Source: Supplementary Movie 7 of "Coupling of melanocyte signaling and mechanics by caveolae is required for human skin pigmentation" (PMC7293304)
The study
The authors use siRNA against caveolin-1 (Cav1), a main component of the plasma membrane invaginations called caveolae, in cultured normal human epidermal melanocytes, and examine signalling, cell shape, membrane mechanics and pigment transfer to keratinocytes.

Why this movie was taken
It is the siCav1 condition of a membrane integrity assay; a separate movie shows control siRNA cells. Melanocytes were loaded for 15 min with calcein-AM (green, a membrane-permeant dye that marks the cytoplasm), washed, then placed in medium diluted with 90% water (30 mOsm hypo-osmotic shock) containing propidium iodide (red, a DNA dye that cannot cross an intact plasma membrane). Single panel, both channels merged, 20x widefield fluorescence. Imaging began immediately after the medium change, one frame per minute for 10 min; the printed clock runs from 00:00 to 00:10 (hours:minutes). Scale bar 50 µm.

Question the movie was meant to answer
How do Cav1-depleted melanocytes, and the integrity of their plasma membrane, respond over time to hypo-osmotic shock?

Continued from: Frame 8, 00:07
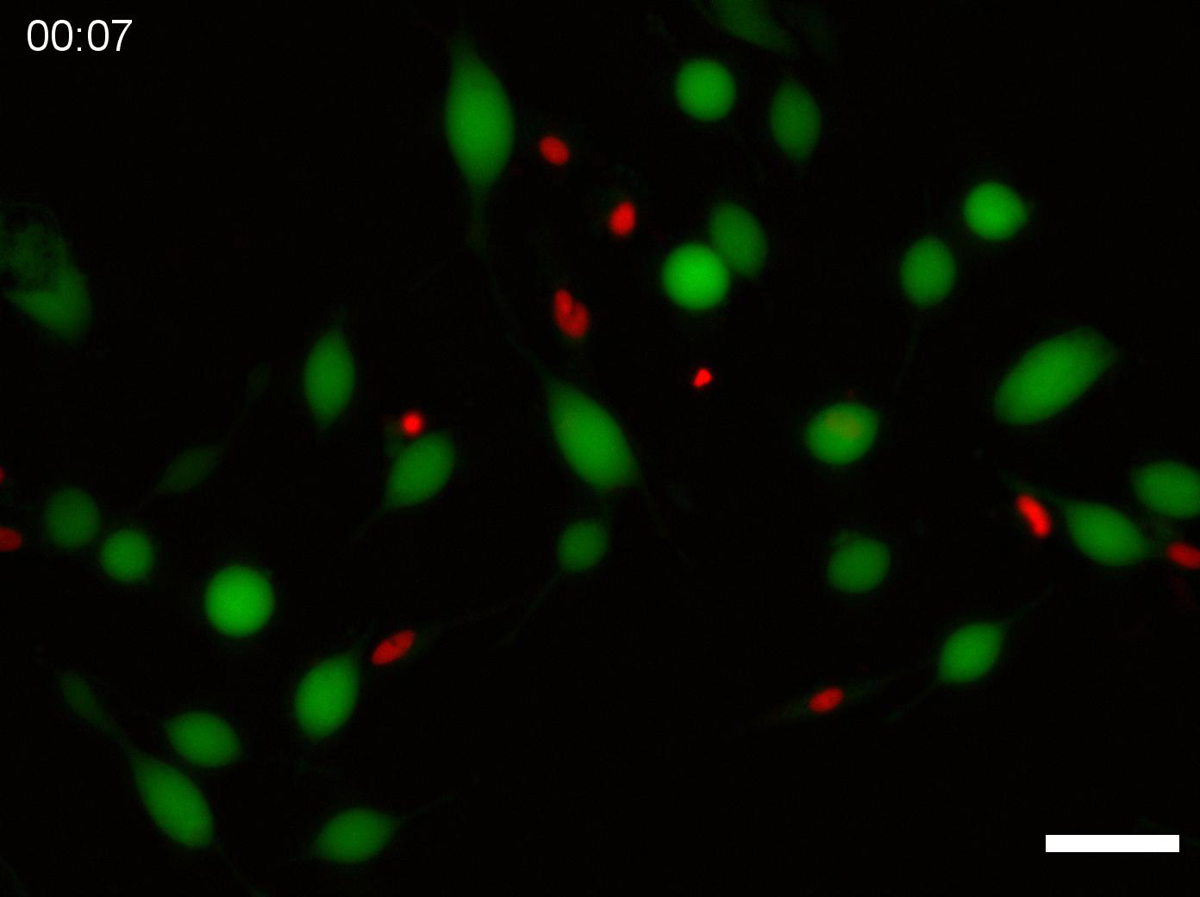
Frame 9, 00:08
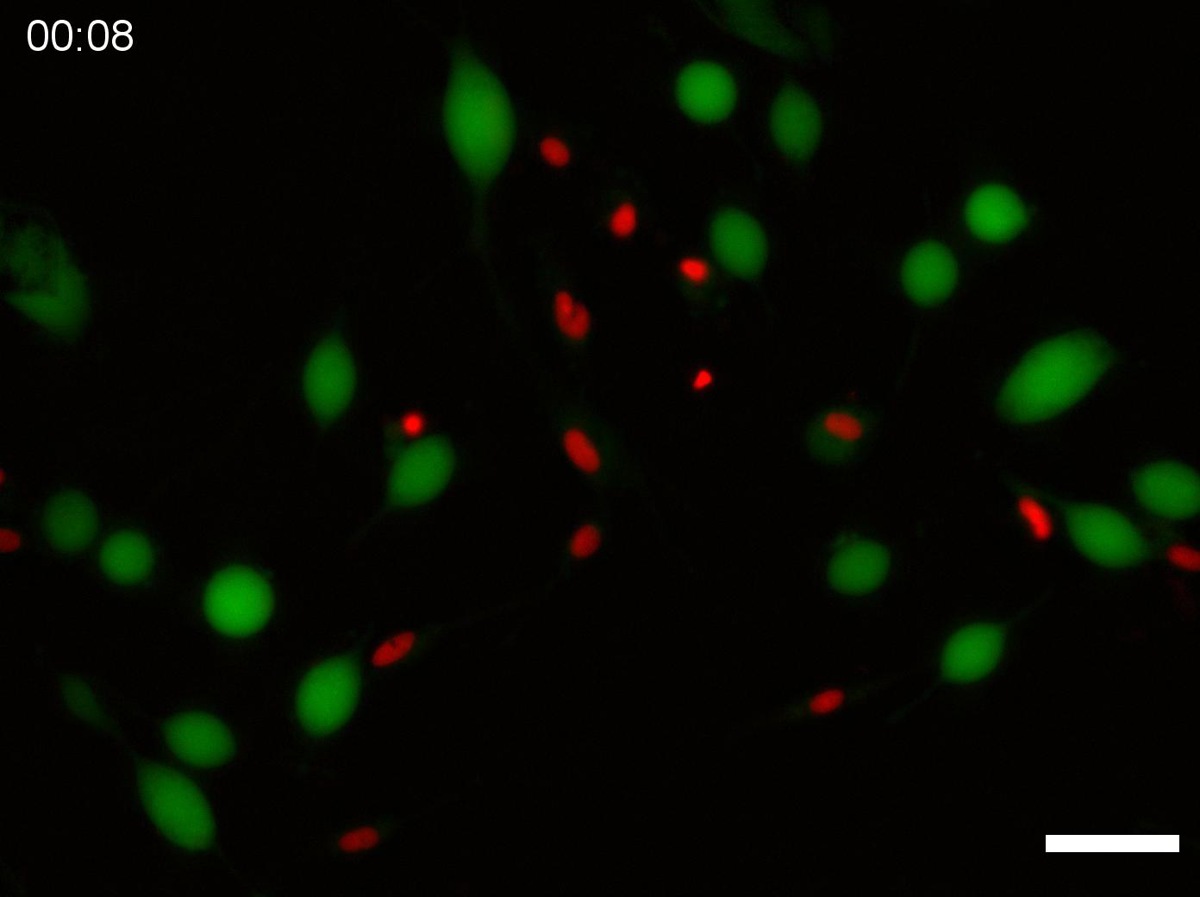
The melanocytes keep rupturing at nearly the same pace: five more end this minute with a propidium iodide-stained nucleus and little or no calcein. They include a bright, round cell that had been holding, the central spindle and the smaller cell beside it. The round cell's touching neighbour stays sealed, so each membrane probably fails on its own rather than spreading rupture by contact.

The oval cell with the faint propidium iodide patch now has a strongly stained nucleus but still a dim calcein-filled body, about a quarter of its former dye. Its small breach was therefore real, and calcein drains more slowly there than in cells emptied within one frame, probably because the opening is smaller.

The thin, dimmed spindle has lost its remaining calcein, and so has the bulb at its tip, yet no stained nucleus appears. Such complete loss points to a breached membrane; this may be a dendrite or fragment without a nucleus, which would give propidium iodide little to stain. A cell at the field edge has also dimmed. The large spindle shows a faint propidium iodide tint mid-body, possibly the start of its failure.

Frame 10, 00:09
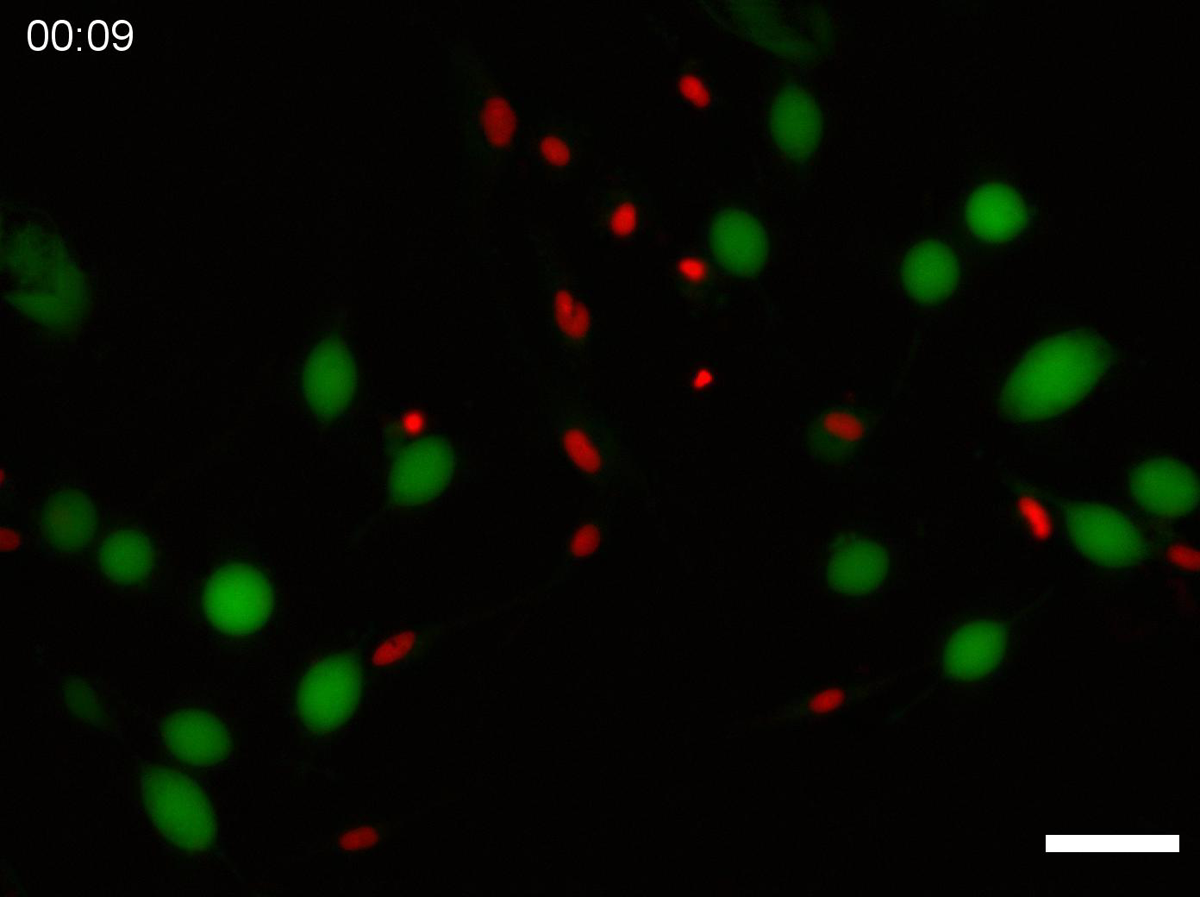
The melanocytes are still rupturing, but more slowly: two membranes fail this minute, against five in the last. The large spindle is one of them. Its faint propidium iodide tint has become a strongly stained nucleus in the same place, while calcein has drained from the body and its long process. Its membrane was therefore probably already slightly permeable before a larger opening let the cytoplasmic dye escape. A bright, round cell also empties within the minute, with no tint visible beforehand, so not every failure shows a leaky stage at this frame rate.

A dimmer round cell in the opposite group now has a faint propidium iodide patch, possibly the next early breach. The cell at the upper edge that dimmed last minute has dimmed further without a stained nucleus, so leakage there is only probable, whereas the patchy cell at the side edge keeps almost all its calcein.

The survivors barely change in size this minute. Continued rupture without obvious further swelling fits time-dependent failure under sustained tension, with the weakest cells perhaps already gone.

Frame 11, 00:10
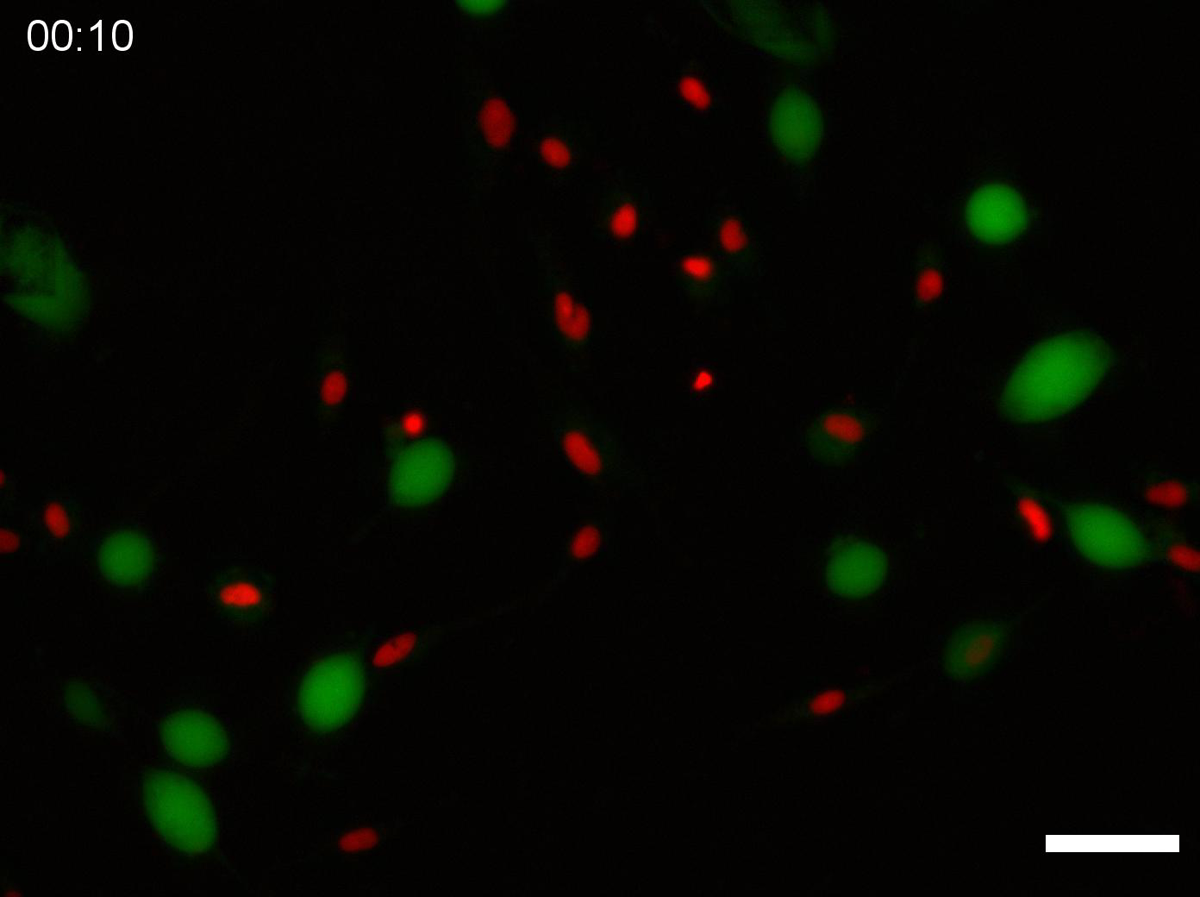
The melanocytes' membranes fail in a second burst: six more cells end this minute with a propidium iodide-stained nucleus and little or no calcein, so my suggestion that the weakest cells were already gone was premature. The dim round cell with the faint patch is among them, confirming an early breach. A very bright sphere with no earlier tint also empties, keeping a thin calcein residue around its nucleus. The remaining member of the spindle pair is partway through, its calcein reduced to about a third and a faint propidium iodide-stained nucleus emerging.

In two pairs of neighbours only one cell ruptures, which again favours individual failure limits. Survivors include round and spindle cells and barely enlarge, so sustained tension probably opens membranes by chance or by gradual weakening of cortex and lipid reserve.

Propidium iodide-stained nuclei now outnumber calcein-filled cells. Cav1-depleted melanocytes thus mostly withstand early swelling, then rupture from about six minutes. At the same time only about five of roughly 30 control cells have ruptured or begun to leak, the first at 00:08, so the fragility fits loss of Cav1, within the limits of one field each.

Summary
Cav1-depleted melanocytes took up water down a steep osmotic gradient, and each cell stayed sealed only while its plasma membrane could accommodate the added volume. In other cells, caveolae flatten to provide part of that reserve; surface folds, rounding and membrane addition provide more, while ion and osmolyte loss limits swelling. At 00:00 nearly all cells retained calcein. By 00:01 one had lost it and gained a propidium iodide-stained nucleus. From 00:02 to 00:05 no further clear ruptures occurred: spindle bodies bulged, processes thinned and many cells rounded, with swelling slowing. Rupture resumed at 00:06, surged at 00:07-00:08, slowed at 00:09 and surged again at 00:10. Most failures emptied calcein within about one frame, but several began with faint nuclear staining or dimming a minute earlier. Neighbouring cells failed at different times, and some round and elongated cells outlasted the movie. Round cells kept swelling slowly: three grew from 12-17 to 19-24 µm across, about half of that gain in the first minute. Roughly doubled apparent surface far exceeds the 3% or so that a bilayer can stretch (PMC2788708), so folds or added membrane must have supplied much of it. Later failures therefore probably reflect sustained tension, slow extra swelling and progressive weakening together.

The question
Cav1-depleted melanocytes swell and round within minutes, mostly keep their membranes sealed until 00:05, then rupture cell by cell. By 00:10 roughly two dozen bodies are propidium iodide-positive, including two from the start, against about a dozen cells that clearly hold calcein. Frames 00:00, 00:03 and 00:05 show swelling with retained integrity; 00:06-00:10 show the losses, and 00:08 and 00:10 make the outcome plain. In the control movie, cells also swell and their processes bead, but the first ruptures come at 00:08 and only about five of roughly 30 cells have ruptured or begun to leak by 00:10. Cav1 depletion thus goes with earlier and far more frequent failure. This agrees with heart muscle cells, in which disrupting caveolae with a cholesterol-removing drug shortened time to lysis from 14.2 to 10.5 min without significantly changing maximum volume (PMC2788708). The limits are one field per condition and more rounded cells at the start in the depleted field, although its spindle cells also ruptured widely. Neither movie shows caveolae or tension, and survivors might rupture after 10 min.

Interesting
First, the long spindle cell's far end becomes a distinct calcein-filled bulb by 00:08 and persists at 00:10, joined to the body by little visible cytoplasm. Tension may pearl processes and perhaps pinch them off. Control processes also form beads within a minute, so beading does not need Cav1 loss, and in neurons low osmolarity enlarges axonal swellings (PMC11706780). I am moderately sure of the narrowing, but not that the bulb is sealed off: elsewhere a thin spindle and its tip bulb lost calcein together across a narrow neck. Membrane-dye imaging and photobleaching of the bulb would test continuity.

Second, one oval cell with a stained nucleus at 00:08 keeps about a quarter of its calcein and loses only about another third of that by 00:10. It may have partly resealed, or the dye may be trapped or bound. Confidence is low; adding a second impermeant dye after rupture, with and without calcium, would test resealing.

Third, swelling itself may differ: the one well-isolated round control cell stopped widening after about a minute (14.5 to 16.5 µm) and later shrank slightly, while depleted round cells kept growing. Cav1 or caveolae might aid volume recovery, but one control cell is too few and confidence is low; measuring volume in many attached cells of both kinds, with ion channels blocked or not, would test it.

